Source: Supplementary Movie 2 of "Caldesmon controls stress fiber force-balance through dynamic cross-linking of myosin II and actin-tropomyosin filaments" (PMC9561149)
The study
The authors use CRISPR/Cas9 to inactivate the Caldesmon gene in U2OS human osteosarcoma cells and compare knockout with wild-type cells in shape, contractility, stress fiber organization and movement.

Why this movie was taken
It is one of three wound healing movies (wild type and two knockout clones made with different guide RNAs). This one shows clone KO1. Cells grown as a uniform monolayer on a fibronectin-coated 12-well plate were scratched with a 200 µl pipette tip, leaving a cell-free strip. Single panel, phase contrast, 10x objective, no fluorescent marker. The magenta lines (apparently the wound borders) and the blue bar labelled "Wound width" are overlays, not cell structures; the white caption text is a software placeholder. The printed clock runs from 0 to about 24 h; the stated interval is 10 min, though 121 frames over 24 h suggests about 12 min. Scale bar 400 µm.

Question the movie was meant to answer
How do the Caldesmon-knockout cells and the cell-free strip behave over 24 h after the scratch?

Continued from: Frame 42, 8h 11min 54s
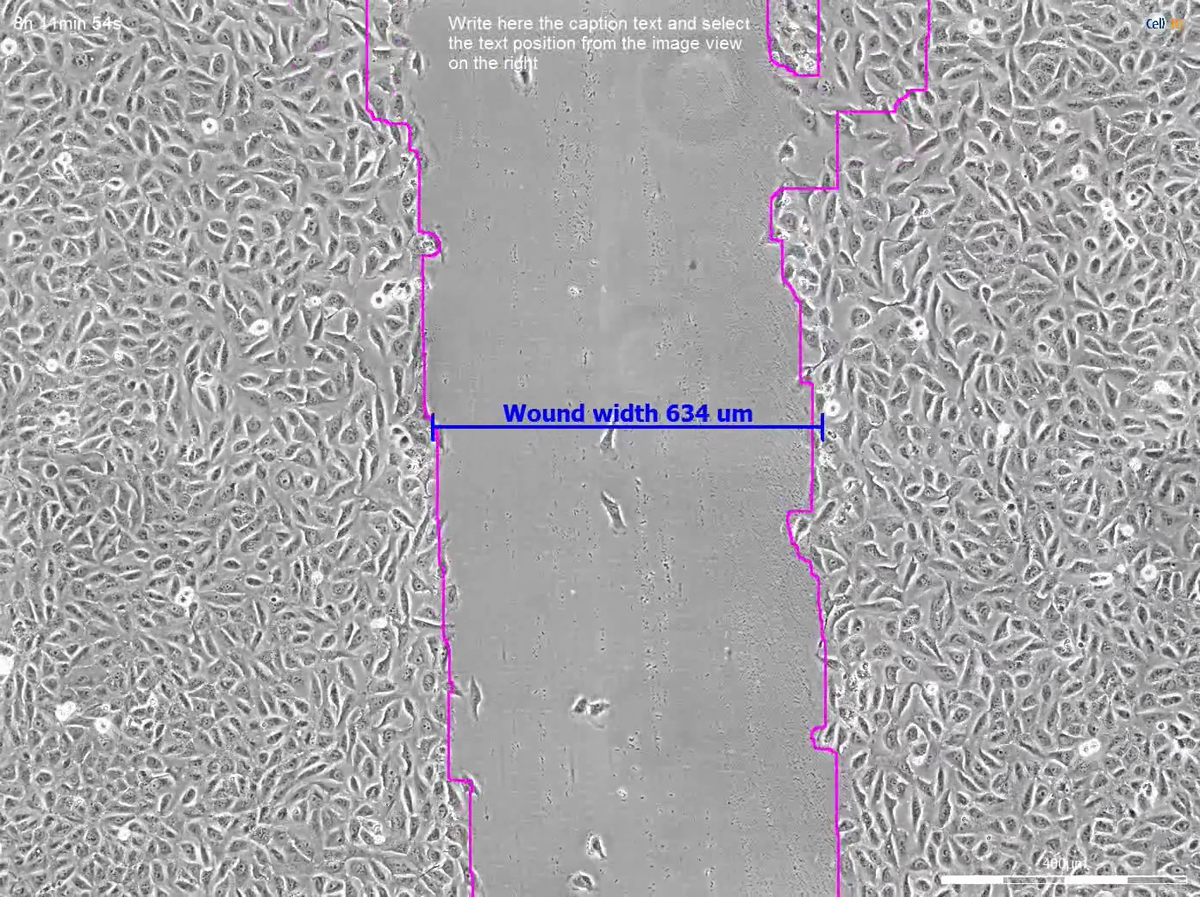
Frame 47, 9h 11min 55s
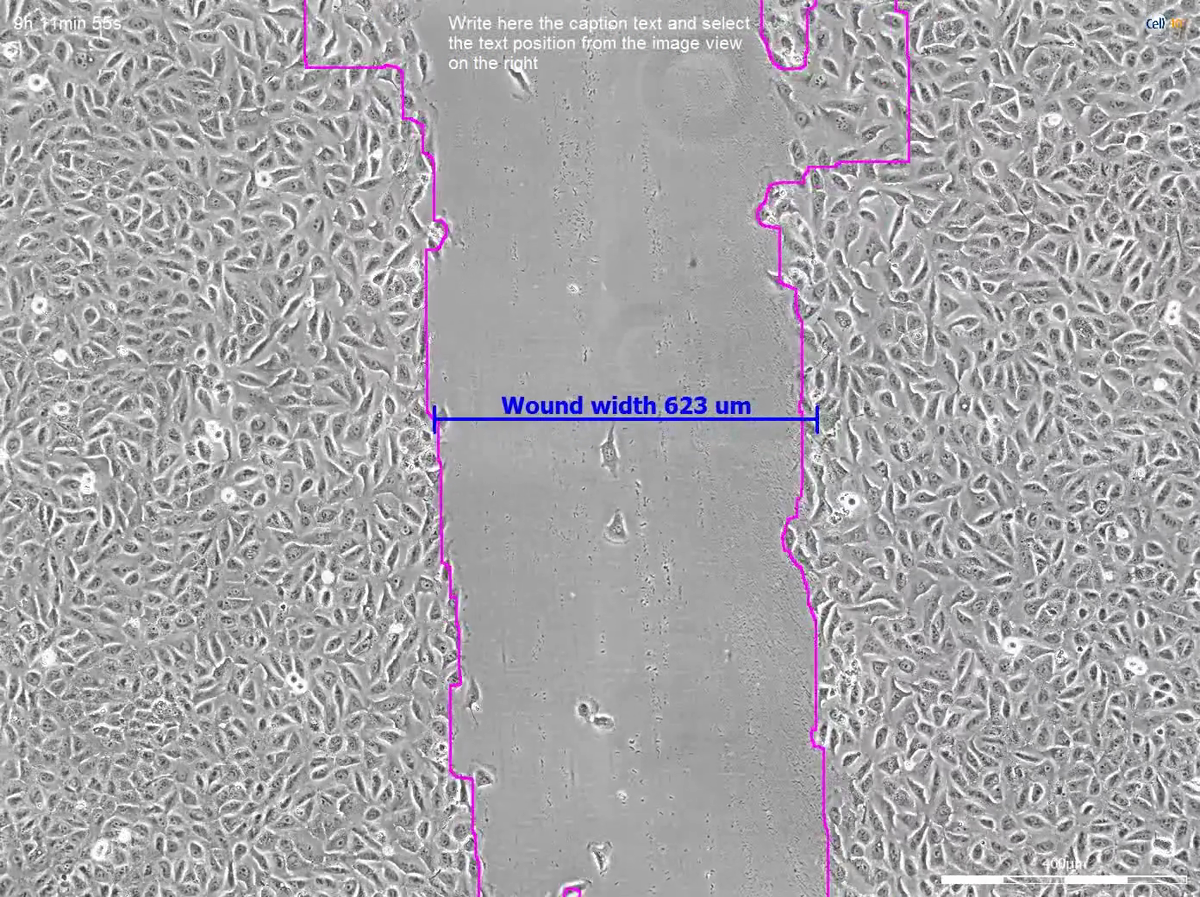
The knockout sheets are still closing the wound at a steady pace. The margins come roughly 30 µm closer in the lower half of the strip and 15–20 µm closer just above its middle, averaging about 25 µm in the hour. The printed gap, 634 to 623 µm after a low of 613 µm, understates this, because the border now cuts into loosely covered sheet high on both sides. Since 6 h the true opening has narrowed by about 70 µm. The sheets now move as deeper masses: cells 250 µm behind the edge travel inward at about 8 µm/h and those 450 µm behind at nearly 5 µm/h, so cells are being supplied to the front from well inside.

The bright cluster behind one margin flattens, fitting my mitotic reading. Deeper in the opposite sheet, a cell rounds up, becomes a doublet and largely respreads within about an hour. Another has just rounded near the edge.

A central stranded cell broadens into a triangle, probably extending a lamella, but barely travels.

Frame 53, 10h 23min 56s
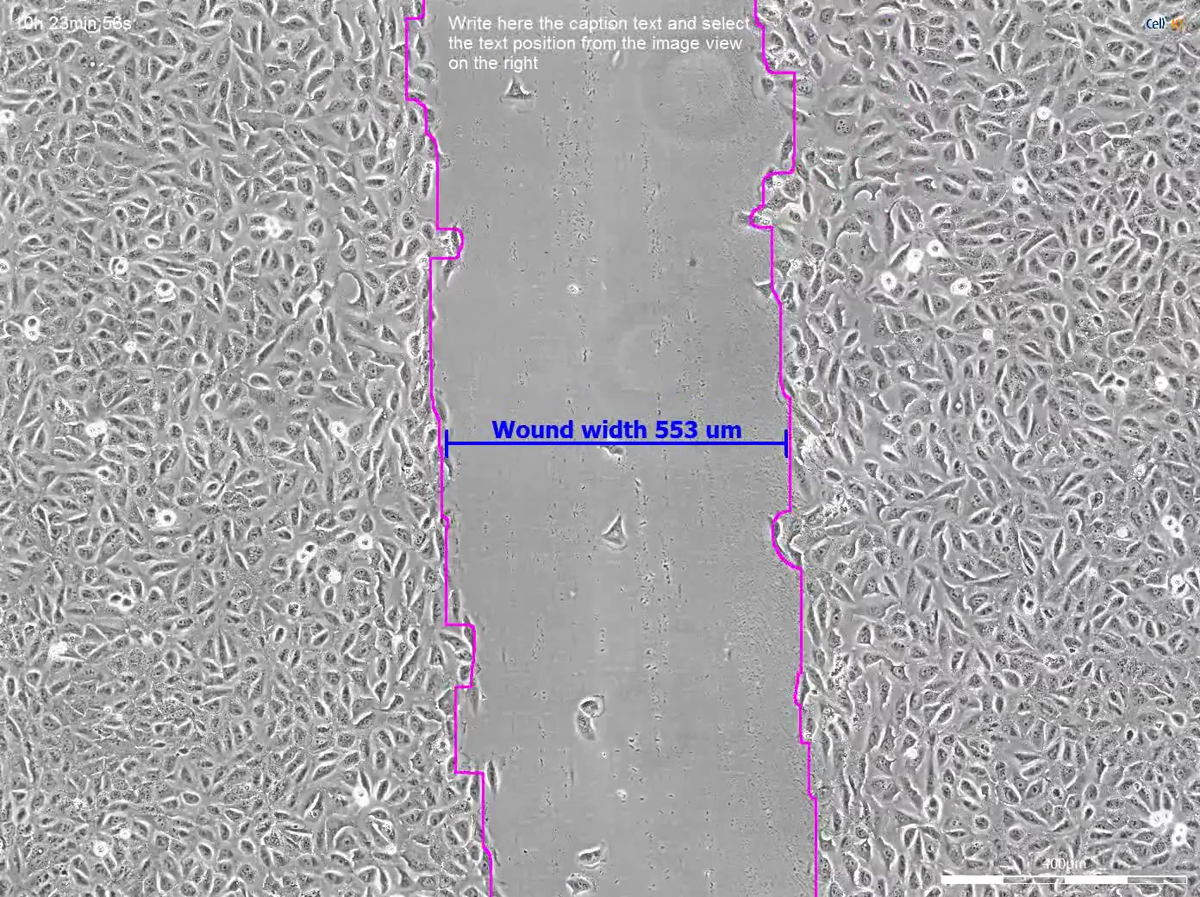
The knockout sheets keep crawling inward, and the gap falls from 623 to 553 µm. The final 35 µm of that comes in a single 12-minute step because the tracing stops counting the sparse pocket as open wound, not because cells surged. The facing margins themselves approach by about 30 µm, both sides contributing. Since 6 h the average is close to 24 µm/h, against about 40 in the first 5 h, so closure has settled at a lower but steady rate.

Well behind the opposite edge, one cell rounds up, becomes a doublet and flattens into a pair within about 40 minutes, and a neighbour follows slightly later. Not every bright body is mitotic: a few featureless ones have stayed bright for hours without splitting and ride along with the sheet, probably dead or dying cells. Divisions could replenish cells behind the front, but do not push the edge directly.

In the strip, the upper central cell stretches into a spindle with long processes at both ends, then abruptly contracts to a compact body still tethered by a thin process. That looks more like retraction of a stretched tail than mitotic rounding or detachment. The triangular cell below, with a broad lamella, barely moves.

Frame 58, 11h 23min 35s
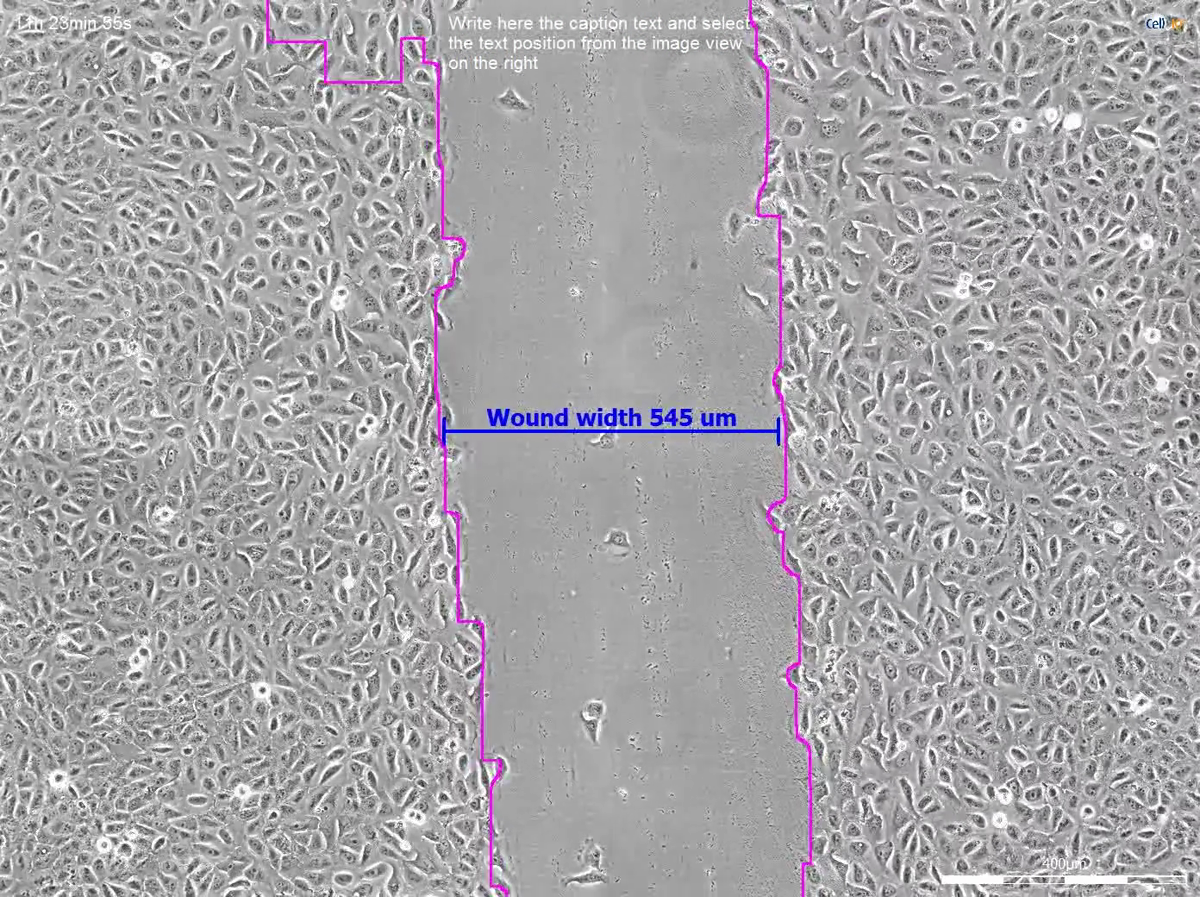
The knockout sheets keep creeping inward, but a few edge cells now break ranks. The gap shrinks from 553 to 535 µm in 48 minutes (about 22 µm/h), close to the recent average. The last reading rises to 545 µm because the border cuts deep into one sheet at its upper end, where the true margin has not retreated.

High on the opposite edge, two cells move some 20–40 µm into the strip and now stand ahead of the margin with bare substrate behind them. That qualifies my earlier statement that leaders do not escape: weak or released junctions probably let some separate while most stay with the sheet. Wild-type U2OS may do the same.

Division continues behind the front: one cell rounds up, becomes a doublet and flattens within about 50 minutes, and a neighbour follows later. In the strip, the triangular cell draws in to a more compact form but hardly travels, so shape change alone is not producing directed migration.

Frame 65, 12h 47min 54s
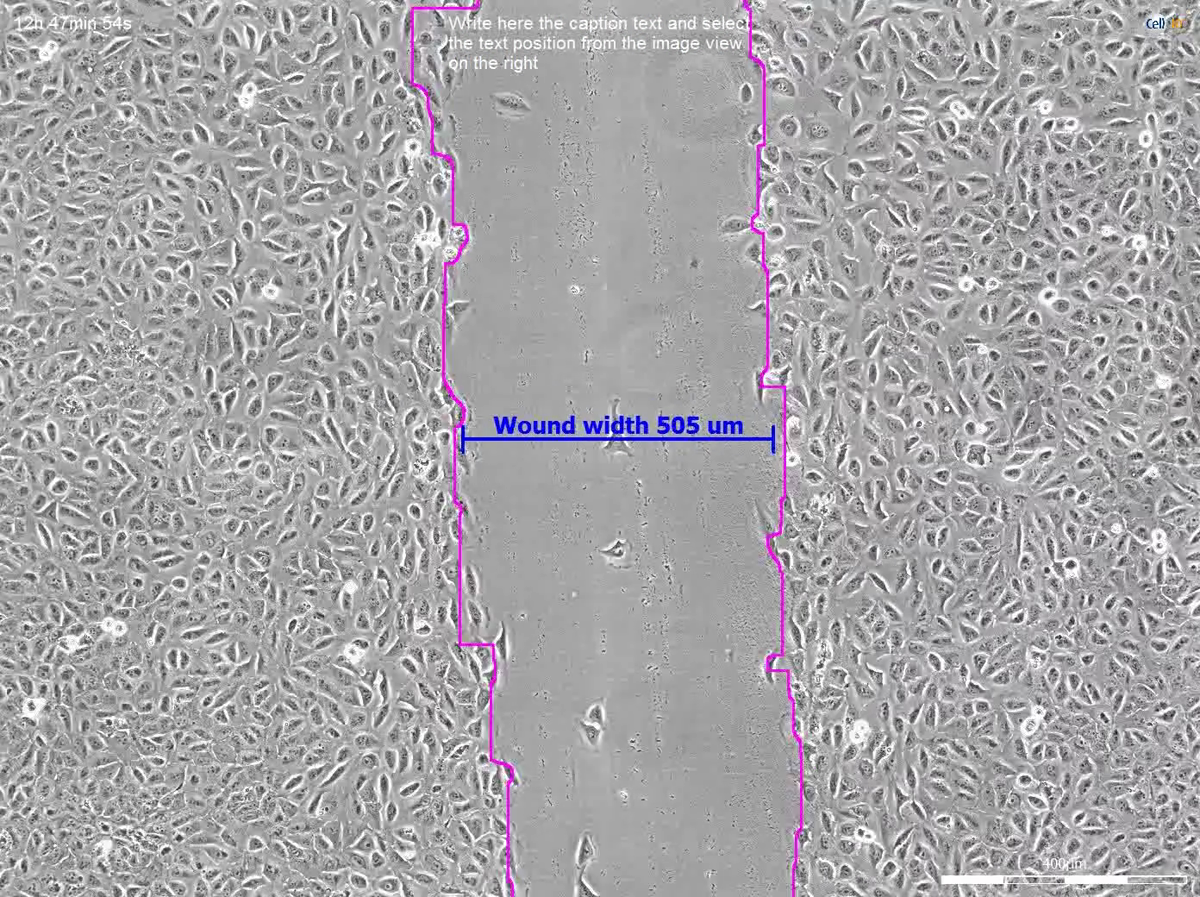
The knockout sheets keep closing the wound at the pace of recent hours. The printed gap falls from 535 to 505 µm, with a wobble near 520 µm, while the cell edges approach at about 24 µm/h. Mid-wound both margins advance, one by roughly 20 µm and the other by about 14 µm. The rows behind now keep up with the edge: cells from the front to about 250 µm inside all move inward at roughly 8–11 µm/h, close to the advance of each margin, so the sheets mostly slide forward and thin little further.

The two cells that broke ranks did not keep going: they hold roughly their positions and the margin closes up to them. Their separation was therefore temporary, which weakens my suggestion of true escape. Perhaps once free they lost the directional bias that contact behind provides.

Deep in that sheet, a rounded cell becomes a doublet and flattens within about an hour, and another doublet follows. Bright cells at the opposite upper edge are probably mitotic too.

The upper central cell in the strip has respread into a three-pointed form with no daughter pair, confirming that its contraction was a transient retraction.

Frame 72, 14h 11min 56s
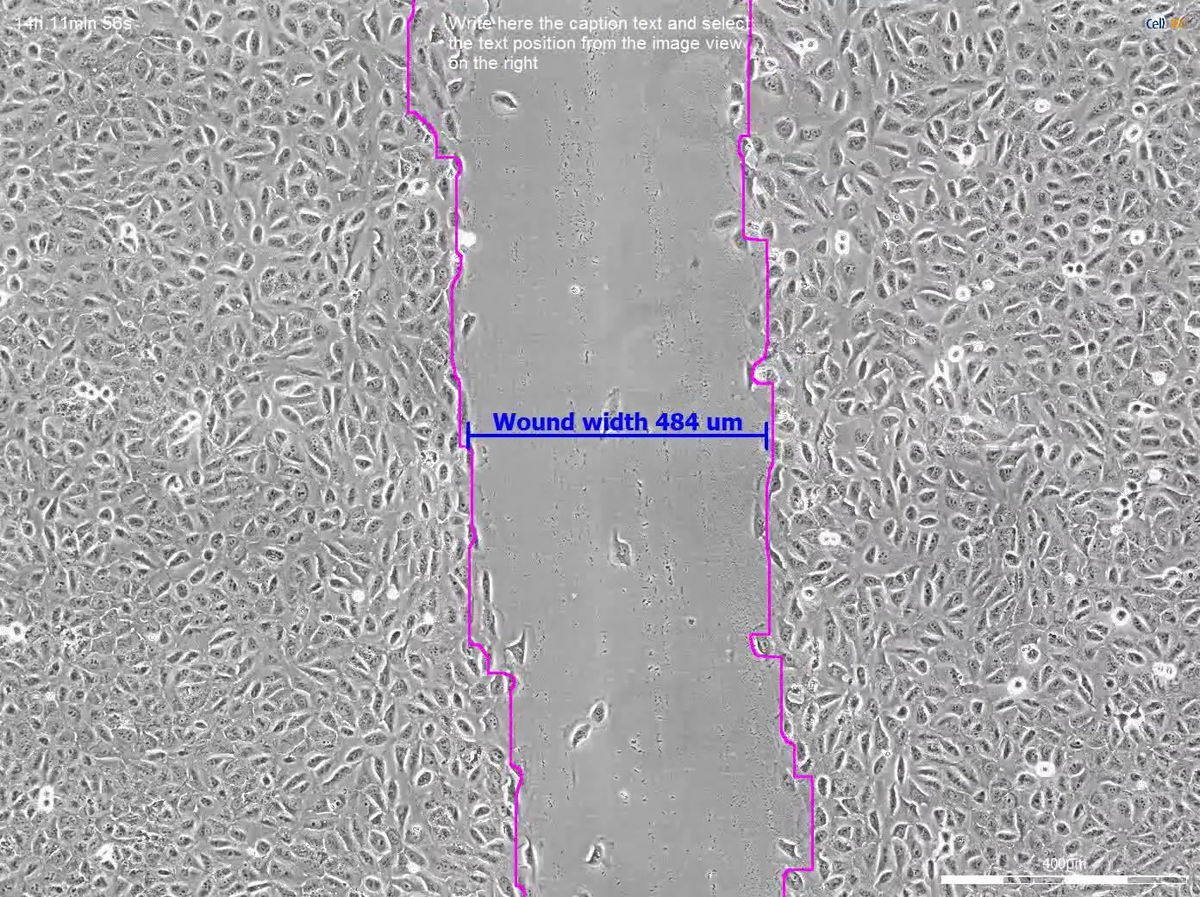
The knockout sheets advance without losing pace, although the printed gap seems to lag, falling from 505 to 484 µm and hovering near 490 µm. The cell edges approach at about 22 µm/h, each margin gaining roughly 10–17 µm mid-wound. The apparent stall is a tracing effect, as is the retreat low on one side, where the border now runs behind a leading cell.

A spindle-shaped cell on the opposite edge moves some 20–30 µm into the strip and becomes angular, with bare substrate behind it. It probably formed new protrusions as its contacts loosened, but earlier leaders stalled, so lasting escape is unproven.

Behind the front, one rounded cell elongates and becomes a doublet within about 24 minutes. Deeper, two adjacent rounded cells become a short chain, probably both dividing, and start losing their bright outline. Proliferation therefore continues alongside the advance. The stranded cells change shape again with little net travel.

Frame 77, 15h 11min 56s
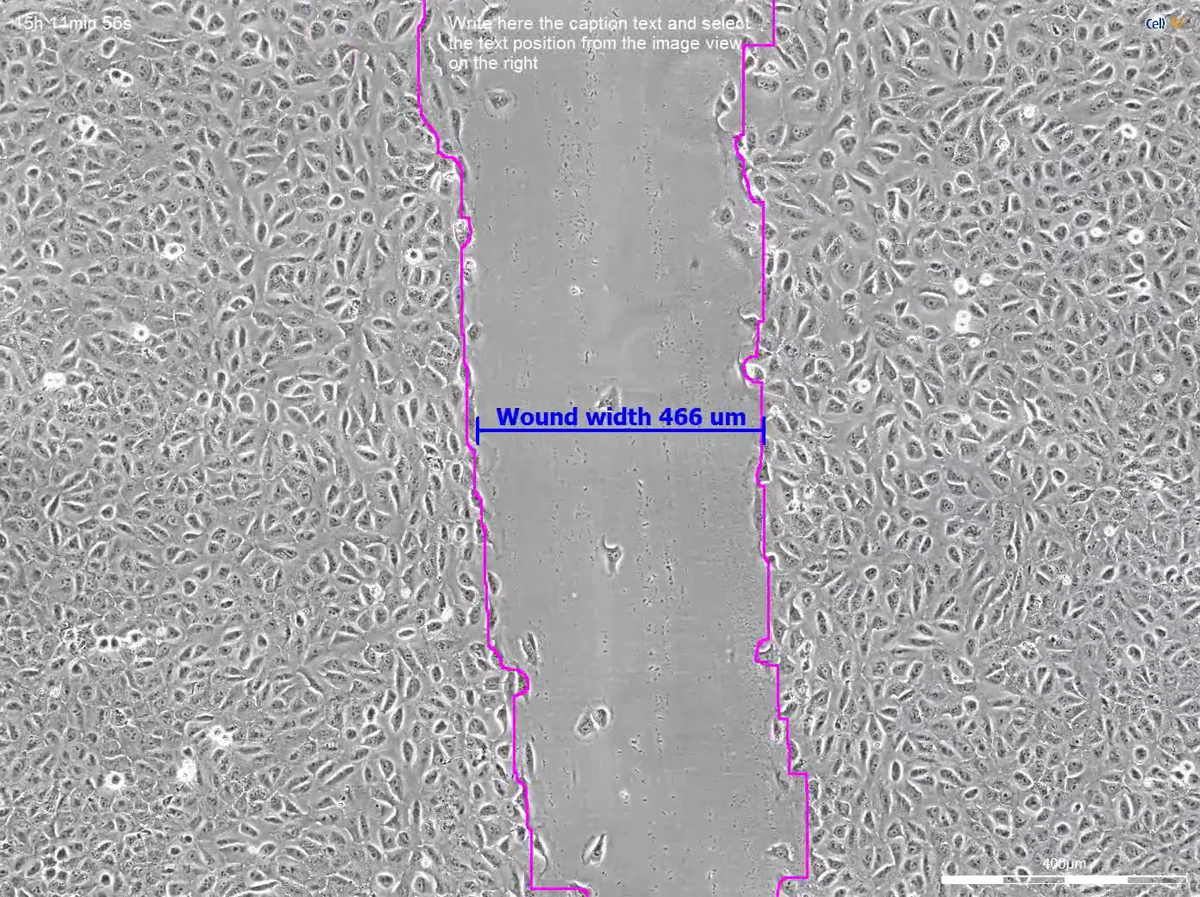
The knockout cells keep crawling inward at the pace of recent hours. The printed gap falls from 484 to 466 µm and the cell edges approach at about 23 µm/h. Nearly all of the printed drop comes in one 12-minute step, when the tracing stops cutting into the upper sheet and clips bare substrate at the lower end, so it is not a burst of movement. The real advance is uneven: one margin gains roughly 10–20 µm from mid-wound downward, the other about 10 µm.

The angular cell that had led the faster side gains little ground and stays just ahead of the margin, more like the earlier stalled leaders than an escape.

Well behind the slower edge, two neighbouring rounded cells become doublets almost together and flatten within about 40 minutes, and another doublet then forms nearby. Continued proliferation there has not lifted that margin's pace. Of the stranded cells, the lower pair draws together and rounds somewhat, with little net travel.

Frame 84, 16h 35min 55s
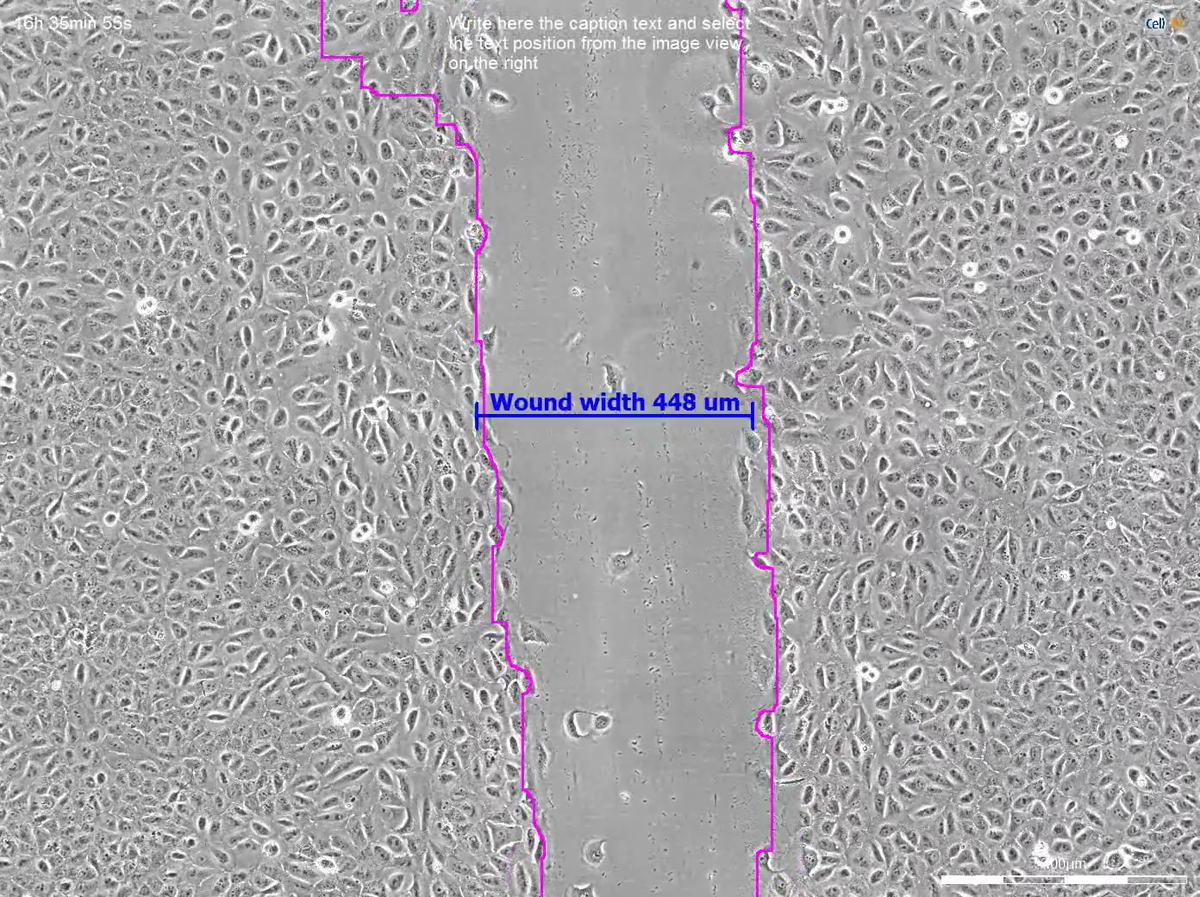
The knockout sheets keep crawling inward even though the measured gap seems to stall. It falls from 466 to 448 µm within about 24 minutes, then hovers between 448 and 455 µm, with the final border cutting deep into sparsely covered sheet at one upper end. The cell edges themselves approach at about 21 µm/h, so there is still no clear slowing beyond the pace held since about 5 h. One margin gains roughly 15–30 µm above and around mid-wound. On the opposite side, spindle-shaped cells extend about 20 µm into the strip, but the trace runs behind them.

Those leaders lie mostly along the edge, so polarity toward the wound remains weak. The angular cell ahead of the lower margin spreads a broader front, probably a lamella, without pulling away.

A rounded cell just behind the faster edge flattens again within about an hour, probably after mitosis, and fresh doublets appear deeper in both sheets. The central stranded cell goes from branched to a slender spindle to compact, and one of the lower pair forms a broad crescent; neither travels far.

